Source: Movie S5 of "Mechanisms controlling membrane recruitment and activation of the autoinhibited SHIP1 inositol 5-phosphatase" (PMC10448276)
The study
The authors use single-molecule TIRF microscopy, on supported lipid bilayers and in living cells, to ask how SHIP1 and several established lipid-binding domains interact with membranes.

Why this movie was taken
It shows an established lipid sensor in cells, for comparison with SHIP1. Differentiated PLB-985 (human neutrophil-like) cells on fibronectin-coated glass express mEos3.2-Grp1, a PI(3,4,5)P3 lipid sensor. A 405 nm pulse converts a fraction of the mEos tags from green to red so that single molecules can be resolved; TIRF illuminates only the zone next to the glass. No stimulation is stated for this movie. Single greyscale panel; bright spots are fluorescent molecules. Stated interval 52 ms, played at 20 frames per second; the printed clock runs from 0.00 to 19.90 s, which fits 50 ms steps better, so the identification is not fully certain. Scale bar 2 µm.

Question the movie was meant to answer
How do individual molecules of this lipid sensor appear, move and disappear at the plasma membrane, and how long does each stay?

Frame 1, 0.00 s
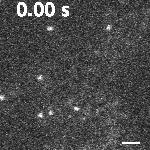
The plasma membrane on the underside of a neutrophil-like cell is the surface being read here. In such cells PI3K phosphorylates PI(4,5)P2 to make PI(3,4,5)P3, while SHIP1 removes the 5-phosphate to give PI(3,4)P2 and PTEN removes the 3-phosphate. Grp1's PH domain grips the PI(3,4,5)P3 headgroup, so a sensor molecule should wander through the cytosol, dock on a lipid, drift with it in the bilayer, and let go. Each visit reports both the lipid and the strength of the bond, giving a yardstick for SHIP1.

At this moment about seven photoconverted Grp1 molecules are resolved on roughly 16 µm of membrane, several in one part of the field and the rest widely scattered. They are compact, as expected if docking slows a molecule enough to concentrate its light within one exposure; unbound sensor moves too fast and would only add haze, which may explain the faint patches between spots. The low count cannot be read as low PI(3,4,5)P3, because only a fraction of the tags was converted. Some lipid is probably present without added stimulus, perhaps through integrin adhesion to fibronectin. One frame cannot show motion or dwell time, and later disappearances could be unbinding or bleaching.

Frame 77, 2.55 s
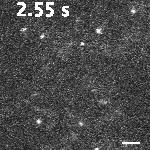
Grp1 exchanges rapidly on the membrane, and its occupancy swings widely without a lasting trend. From about seven molecules at the start, the number climbs to about fourteen near 1.0 s, falls to about four to five at 1.55 and 2.1 s, and is back near seven or eight now. That fits docking and loss that balance only on average, with converted sensor in the cytosol probably resupplying the membrane.

Individual molecules are much less persistent. None of the original seven is still there at 2.55 s, although two at lower left hold on until 0.8-0.9 s. Visits differ greatly: many sensors appear for one or two exposures, while one at the upper right can be followed from 0.20 to 1.50 s, wandering about 2 µm toward the edge. Another, left of centre, stays from 1.05 to 1.90 s with a net drift of only about 1 µm. Bleaching remains an alternative to release at the end of each visit.

The initial grouping has dispersed and several molecules now occupy formerly empty membrane, so there is no sign of a fixed PI(3,4,5)P3 patch. Slightly stretched spots may be bound molecules moving during the exposure.

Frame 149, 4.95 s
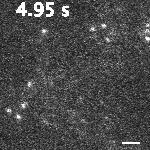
Grp1 molecules travel with their lipid as well as exchanging. One molecule near the field's edge, with no close neighbour, is present in every exposure from 2.50 to 3.40 s, a visit of 0.9 s. Its steps give a diffusion coefficient near 0.25 µm²/s, plausible for a PH domain riding one fluid phosphoinositide. Several others move at the same pace for a second or so, including one of a close upper pair from 2.20 to 3.35 s.

Occupancy rose to about fourteen near 2.85 s, fell to about five between 4.1 and 4.5 s, then recovered to about ten. Recovery means new arrivals outpaced loss, probably by docking from the cytosol, though some molecules could diffuse in from the sides; bleaching alone would only deplete them.

Molecules now cluster loosely around the edges, with the centre empty, but they occupied that centre at 3.75 s, so chance is enough to explain it. The pair present at 4.55 s is still bound within the present group of four, one of them since 4.20 s.

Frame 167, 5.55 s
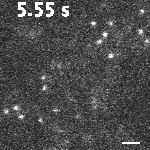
Individual Grp1 molecules continue to be followed while bound. Two neighbours on the upper part of the membrane persist throughout these 0.6 s, each wandering about 0.05-0.45 µm per 0.1 s. That gives a rough diffusion coefficient of 0.1-0.3 µm²/s, supporting my earlier estimate and the idea that the PH domain drifts with its PI(3,4,5)P3.

Visits vary widely. An isolated molecule stays near one place until 5.25 s and is lost by 5.30 s, while another lasts only from about 5.20 to 5.30 s. Random single-step unbinding would give such a spread, though bleaching or mEos blinking also shortens tracks. The group of four loses two members by 5.15 s; its third member now is a replacement that docked by 5.35 s.

Occupancy dipped to about seven, then jumped to about fifteen, close to the earlier peaks near 1.0 and 2.85 s. Arrivals briefly outpaced losses, through docking or perhaps fresh photoconversion; one peak does not establish a PI(3,4,5)P3 rise.

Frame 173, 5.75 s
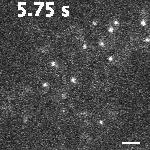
Most of the bound Grp1 molecules hold on through these 0.2 s, and at 50 ms steps their identities are fairly secure. Seven of the eight on the upper membrane remain, and their mobility varies. One shifts barely 0.1 µm while another travels about 1 µm. Averaging these with a slow survivor nearer the middle gives about 0.2-0.3 µm²/s, within my earlier range, so the PH domain still appears to ride its lipid.

One molecule smears into a streak for a single exposure, then is compact again about half a micrometre away. A step that long in 0.1 s is unusual but possible for ordinary drift at this rate; a brief release and rebinding, or a second sensor passing by, would look the same.

Exchange continues elsewhere. Two of the lower trio are lost by 5.65 s, and the third fades without clearly disappearing, while two molecules land nearer the centre by 5.60 s and stay at least 0.15 s. Occupancy falls from about fifteen to twelve or thirteen, so the peak was probably a fluctuation rather than a sustained PI(3,4,5)P3 rise.

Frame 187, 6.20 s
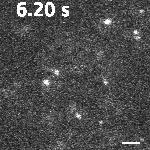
Grp1 molecules separate into long visits and brief ones. Two neighbours left of centre stay bound throughout these 0.45 s, with net shifts of about 0.3 and 1.0 µm. A more central molecule wanders up to half a micrometre and returns, then vanishes between 6.15 and 6.20 s. Another holds within about 0.25 µm until 6.05 s and is lost by 6.10 s. Net shift understates movement: step by step these four cover roughly 0.06-0.4 µm²/s, so most still move at the pace estimated before, and one that returns to its start is not slow. Other sensors appear for only one or two exposures, as expected for variable unbinding times.

The lowest molecule stays put within measurement error, too still for free lipid diffusion. It may be tethered, or stuck nonspecifically to the glass, so its dwell time may not report PI(3,4,5)P3. The faded member of the lower-left trio brightens again and lasts to 6.05 s, which fits mEos blinking or a dip out of the illuminated zone better than release.

Three upper neighbours become one bright, broad spot by 6.15 s, through loss or unresolved overlap; neither shows binding between them. Occupancy climbs back to about fifteen near 5.95 s before falling to about nine, so these peaks come and go within a few tenths of a second.

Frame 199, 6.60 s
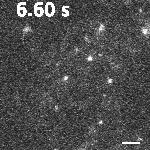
Membrane exchange continues around a few long-lived Grp1 molecules, with eight or nine clearly resolved now, close to the count at 6.20 s. The left-of-centre pair parts ways: one drifts about 0.8 µm before being lost between 6.35 and 6.40 s, after about 0.85 s bound, while the other remains, extending its visit to at least 1.0 s. Its step-to-step movement gives roughly 0.5 µm²/s here against about 0.2 over the preceding interval, a spread that so few steps can produce.

Another molecule appears near the centre by 6.35 s and then stays within about 0.3 µm through 6.60 s, perhaps slowed by local membrane crowding. Other visits last only one or two exposures.

A sensor right of centre fades at 6.35 s, is not resolved at 6.40 s, and one is back nearby at 6.45 s. So short a gap favours mEos blinking over a new arrival; immobilised mEos3.2 is known to go dark several times, often for only a few exposures [PMC7536177]. Disappearance alone therefore cannot establish release. The stationary lower molecule still has not moved measurably, strengthening the case for tethering or sticking to the glass.

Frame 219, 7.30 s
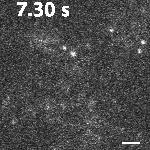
Grp1 molecules let go of, or bleach from, the membrane faster than they are replaced late in this interval. Ten or more are resolved at 6.95 s, only three or four clearly at 7.20 s and five now. The survivors stay compact, so a focus shift is unlikely. With so few molecules, chance clustering of independent losses is enough, and PI(3,4,5)P3 need not have fallen.

The left-of-centre molecule is last seen at 6.70 s, after about 1.1 s bound. The upper one lasts until about 7.15 s, drifting about 0.7 µm and then barely moving; a plain random walk makes such pauses, so they need not mean a change in binding.

The stationary lower molecule holds its place through 7.10 s and is gone by 7.15 s, after about 1.35 s. Its immobility still suggests tethering or sticking, since bleaching would remove a stuck sensor too.

Two central molecules come within about 0.6 µm of each other at 6.75 and again by 6.95 s, yet only one remains near there at 7.20 s, so nothing indicates lasting association. Both members of the present left-of-centre pair are newcomers, docked at about 6.95 and 7.20 s.

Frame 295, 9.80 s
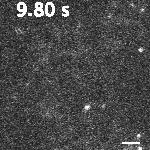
Grp1 keeps cycling on and off a membrane that still offers docking sites. Usually about five to nine molecules are resolved, with brief lows of three or four, so the dip near 7.20 s was probably chance, with docking or fresh photoconversion replacing the losses.

Near the right edge, what could pass for one long visit is a series of landings. One sensor leaves by about 8.75 s, another is there from 8.85 to 9.10 s, the site is empty near 9.2 s, and a third arrives at 9.30 s and holds within about 0.3 µm until now. Repeated docking at one place can therefore mimic a slow, long-lived molecule. A genuine long visit is that of an upper-left molecule, present from 8.25 to 9.45 s while drifting at about 0.3 µm²/s. A left-hand molecule shifts little from 8.90 s and is lost after 9.70 s, so slow movement does not guarantee a long visit.

The left-of-centre pair is lost by about 7.5 s, and newcomers beside it are gone by 7.80 s. At 9.40 s a faint curved streak over 2 µm long, absent in the exposures on either side, may be unbound sensor diffusing through the cytosol near the membrane.

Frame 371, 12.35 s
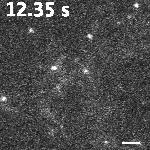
Grp1 docking on the membrane dips and recovers. Six to eight molecules at 9.80 s fall to between one and four from about 10.05 to 10.45 s, then climb to about twelve by 10.85 s, with six to nine now. The membrane stays nearly empty for some 0.4 s, yet recovery is full, which fits independent binding and loss rather than cleared PI(3,4,5)P3.

One molecule near the upper right stays bound from 10.50 to 11.55 s, about 1 s, and is then lost. A central one docks at about 11.60 s beside another that is just being lost, and remains until now, drifting at about 0.2 µm²/s, again the pace of one fluid lipid.

Left of centre, sensors occupy much the same place from 10.25 to 10.75 s, near 11.5 s and from 12.00 s until now, with gaps of several tenths of a second between. Each drifts while it is there, so one stationary blinking molecule is unlikely; separate landings, by coincidence or on locally lipid-rich membrane, fit better.

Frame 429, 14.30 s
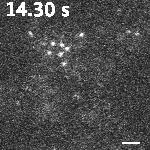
Grp1 docking goes from sparse to locally crowded. About nine to eleven molecules at 12.5-12.7 s fall to one to five between 13.4 and 13.75 s and recover to about ten now, six of them within roughly 2 × 2 µm. They arrive one after another: two or three appear there at 14.00-14.05 s and the rest between 14.15 and 14.30 s, so most docked within 0.35 s, and at most one or two drifted in.

The crowd looks striking, but it builds from staggered single landings. If visits like those in this recording are placed at random times, a group this tight turns up in roughly one recording in five, so chance is a fair explanation. A brief local rise in PI(3,4,5)P3 is possible, as is membrane lying closer to the glass. Whether the group persists will help decide.

Some visits are longer: an upper-central molecule stays from 12.30 to 13.05 s, and one of two central neighbours from 12.55 to 13.35 s. A molecule near the lower right stays within about 0.6 µm from 12.45 to about 13.35 s. The site is then empty until another sensor appears at 13.65 s, a new landing or a blinking tag.

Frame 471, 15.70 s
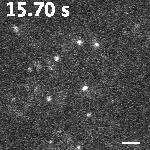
The crowd of bound Grp1 comes apart within about half a second, so nothing sustained was holding it there. Of the six molecules packed together at 14.30 s, about four remain, more spread out, at 14.50 s, and only one is clearly there by 14.75 s. Its members leave after about half a second each, like sensors elsewhere. A lasting PI(3,4,5)P3 patch should have kept drawing in sensor. A brief pulse cannot be excluded, since lipid moving at 0.3 µm²/s would leave a 2 µm patch in about a second, but chance or transient close contact with the glass now explains it as well.

Some visits outlast this turnover. The upper-left molecule can possibly be followed for the full 1.4 s, but steps near 14.55 and 14.70 s are long enough for a neighbour to have taken over; from 14.70 to 15.65 s it is continuous at about 0.3 µm²/s, again as expected for drift with one lipid. A lower molecule stays continuously from 14.55 s until now, about 1.15 s, moving at only about 0.13 µm²/s.

Only three or four are clear at 15.00 s, but seven or more are bright now, so docking continues.

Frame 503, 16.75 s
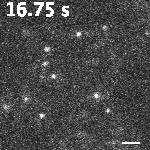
Long Grp1 visits now stand out against rapid turnover. A bright molecule near the centre stays bound for the whole 1.05 s, shifting about 0.15-0.6 µm per sampled step and ending about 1.5 µm from its start. Another near the lower edge lasts at least 0.9 s, then is lost between 16.60 and 16.75 s. Both are well separated from competitors and give about 0.2-0.3 µm²/s, strengthening the case for the PH domain drifting with one lipid. Their steady wandering also argues against sticking to the glass.

Others leave fast: at least four molecules bright at 15.70 s have no plausible successor by 15.85 s, whether through release, bleaching or mEos blinking. Occupancy falls to about four or five by 16.05 s, then recovers to about ten, as in earlier dips. Several newcomers dock in a loose column left of centre by 16.60 s, and three probably remain now, too few and too briefly observed to indicate a PI(3,4,5)P3 patch.

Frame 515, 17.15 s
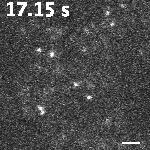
Grp1 keeps releasing and docking while several molecules hold on. Two neighbours left of centre are bound at the end. One docked at 16.85 s and stays within about 0.4 µm. The other belongs to the loose column, whose lowest member is lost after 16.90 s; the remaining two close to about half a micrometre at 17.00 s and only one is resolved from 17.05 s. Which of them survived cannot be told, and their meeting does not show binding.

At 16.95 s a faint streak nearly 2 µm long runs down from the middle of the column, followed by a patch of haze at 17.00 s. It may be a sensor moving fast after release, which bleaching would not leave, but a passing cytosolic molecule could look the same. The bright molecule right of centre barely moves from 16.85 to 16.95 s and is gone by 17.05 s. It can be followed without a gap from 15.55 s, so its visit lasted about 1.5 s.

At lower left a newcomer and a persistent molecule close from about 1.2 to 0.5 µm by 17.10 s, which chance diffusion can explain. Occupancy rises to about fifteen and returns to ten, again without a sustained increase.

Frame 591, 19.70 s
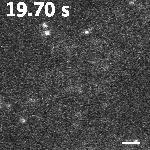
Grp1 is still cycling on and off the membrane as the recording nears its end, and one visit is the longest mobile one I could follow. A molecule in the lower left half docks at 17.55 s and remains until 19.50 s, about 1.95 s, unresolved only at 18.75 s. It moves at about 0.2 µm²/s, again as expected for a PH domain drifting with its lipid. No neighbour comes close enough to make a swap likely.

Upper left, sensor is present for most of the interval but not as one visit. A molecule seen at 18.00 s fades between 18.25 and 18.45 s, two overlap near 18.65-18.70 s, the brighter one is lost by 19.60 s, and the lower member of the present pair appears at 19.65 s.

At the upper-right edge, sensor stays within about 0.2 µm from 17.85 s until now, brightening and dimming. This is too still for free lipid diffusion, so sticking, tethering or repeated docking is likelier.

One of the left-of-centre pair is lost by 17.25 s; the other probably lasts to about 17.95 s, with a newcomer landing beside it. The converging lower-left molecules leave one, lost after 17.70 s, so nothing indicates lasting association.

Most counts are seven to eleven until about 19.45 s, then about five; similar dips recovered earlier, so this one need not mean falling PI(3,4,5)P3.

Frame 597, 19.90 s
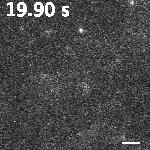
Grp1 molecules leave the membrane one after another with no clear replacement as the recording ends, taking occupancy from about five to two clear ones plus faint signals. The survivors stay sharp, so focus was not lost. The small numbers allow chance, and too little of the recording remains to show recovery.

The upper-left pair separates from about 1.0 to 1.25 µm and dims by 19.80 s. One member is lost by 19.85 s, the other by 19.90 s. The lower one had docked only at about 19.65 s, so its visit lasted about 0.2 s. A faint spot near it could be mEos blinking or a new arrival. Fading together might mean that membrane locally lifted from the glass, since release or bleaching is usually abrupt. The lower-left molecule holds its place, then is lost by 19.85 s.

The upper-central molecule stays bound, drifting about 0.7 µm at roughly 0.3 µm²/s, consistent with riding one PI(3,4,5)P3. The upper-right edge molecule barely moves, further favouring sticking or tethering. Its recording stops mid-visit, as does the central one's, so both dwell times are minimums.

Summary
PI3K makes PI(3,4,5)P3 in the plasma membrane, and SHIP1 and PTEN remove it. Grp1's PH domain is known to bind this lipid, so each spot should be one sensor that docked from the cytosol. Throughout the recording, Grp1 exchanged rapidly on the cell's underside. Usually five to ten molecules were resolved, with brief peaks near fifteen (about 1.0, 2.85, 5.5-6.0 and 17.05 s) and dips to one to four (10.05-10.45, near 13.6 and near 16.0 s). Each dip recovered except the last, at 19.90 s, where the recording ended. The spread of counts is about what independent docking and loss would give, so none of the peaks or dips needs a change in PI(3,4,5)P3. Recovery shows that new molecules kept arriving, by docking or fresh photoconversion. Bound molecules wandered at about 0.25 µm²/s, mostly 0.1-0.4, with displacement growing steadily with time, as expected for a domain riding a fluid lipid. A crowd of six at 14.30 s had dispersed by 14.75 s. I saw no lasting PI(3,4,5)P3 patch or sustained trend, although sparse labelling would hide modest changes. Basal PI3K activity, perhaps from adhesion to fibronectin, probably supplies the lipid.

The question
Largely answered for apparent dwell times. Grp1 molecules appear abruptly as compact spots, wander laterally and usually vanish within one or two exposures. Followed exposure by exposure, apparent visits average about 0.2-0.25 s with a median near 0.1 s; about 14% last 0.5 s or more and about 4% reach 1 s. The longest clear mobile ones are about 1.5 s (15.55-17.00 s) and 1.95 s (17.55-19.50 s). Bleaching and mEos blinking shorten these values, and close neighbours can swap. In the paper's matching movie of mEos3.2-LactC2, a PS sensor, fewer visits last only one exposure (17% against 38%), although longer visits thin out at a similar rate. So bleaching probably does not explain most brief Grp1 visits, but may limit the long ones. Two visits were cut off by the end. Without a PI3K inhibitor or binding-dead mutant, the movie cannot prove that binding depends on PI(3,4,5)P3.

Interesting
1. Two Grp1 signals barely move (lower cell, 5.75-7.10 s; upper-right edge, from 17.85 s to the end), at about a tenth of the usual mobility or less. Most other long visits fit one shared diffusion rate, so slow and fast stretches within them need no special cause. The two could be tethered, confined or stuck to glass. That they are immobile is fairly sure; the cause is not. Test: compare a binding-dead PH domain, and image actin or adhesions alongside.

2. Six molecules gathered within about 2 × 2 µm at 14.30 s, most docking one by one within 0.35 s. A brief local PI(3,4,5)P3 pulse or closer contact with the glass is possible, but random timing of the observed visits gives such a group in about one recording in five. Confidence is low. Test: map docking rates with and without PI3K inhibition, beside an inert membrane marker that reports contact.

3. A streak ran from the spot of a bound molecule at 16.95 s, beside others being lost, and near the right edge (8.5-9.8 s) separate landings looked like one long visit. Grp1 may release and rebind nearby, making one apparent visit several. Confidence is low, since passing cytosolic sensor looks alike, and the half-micrometre jump near 5.60 s is within reach of ordinary diffusion. Test: faster imaging with sparser conversion.

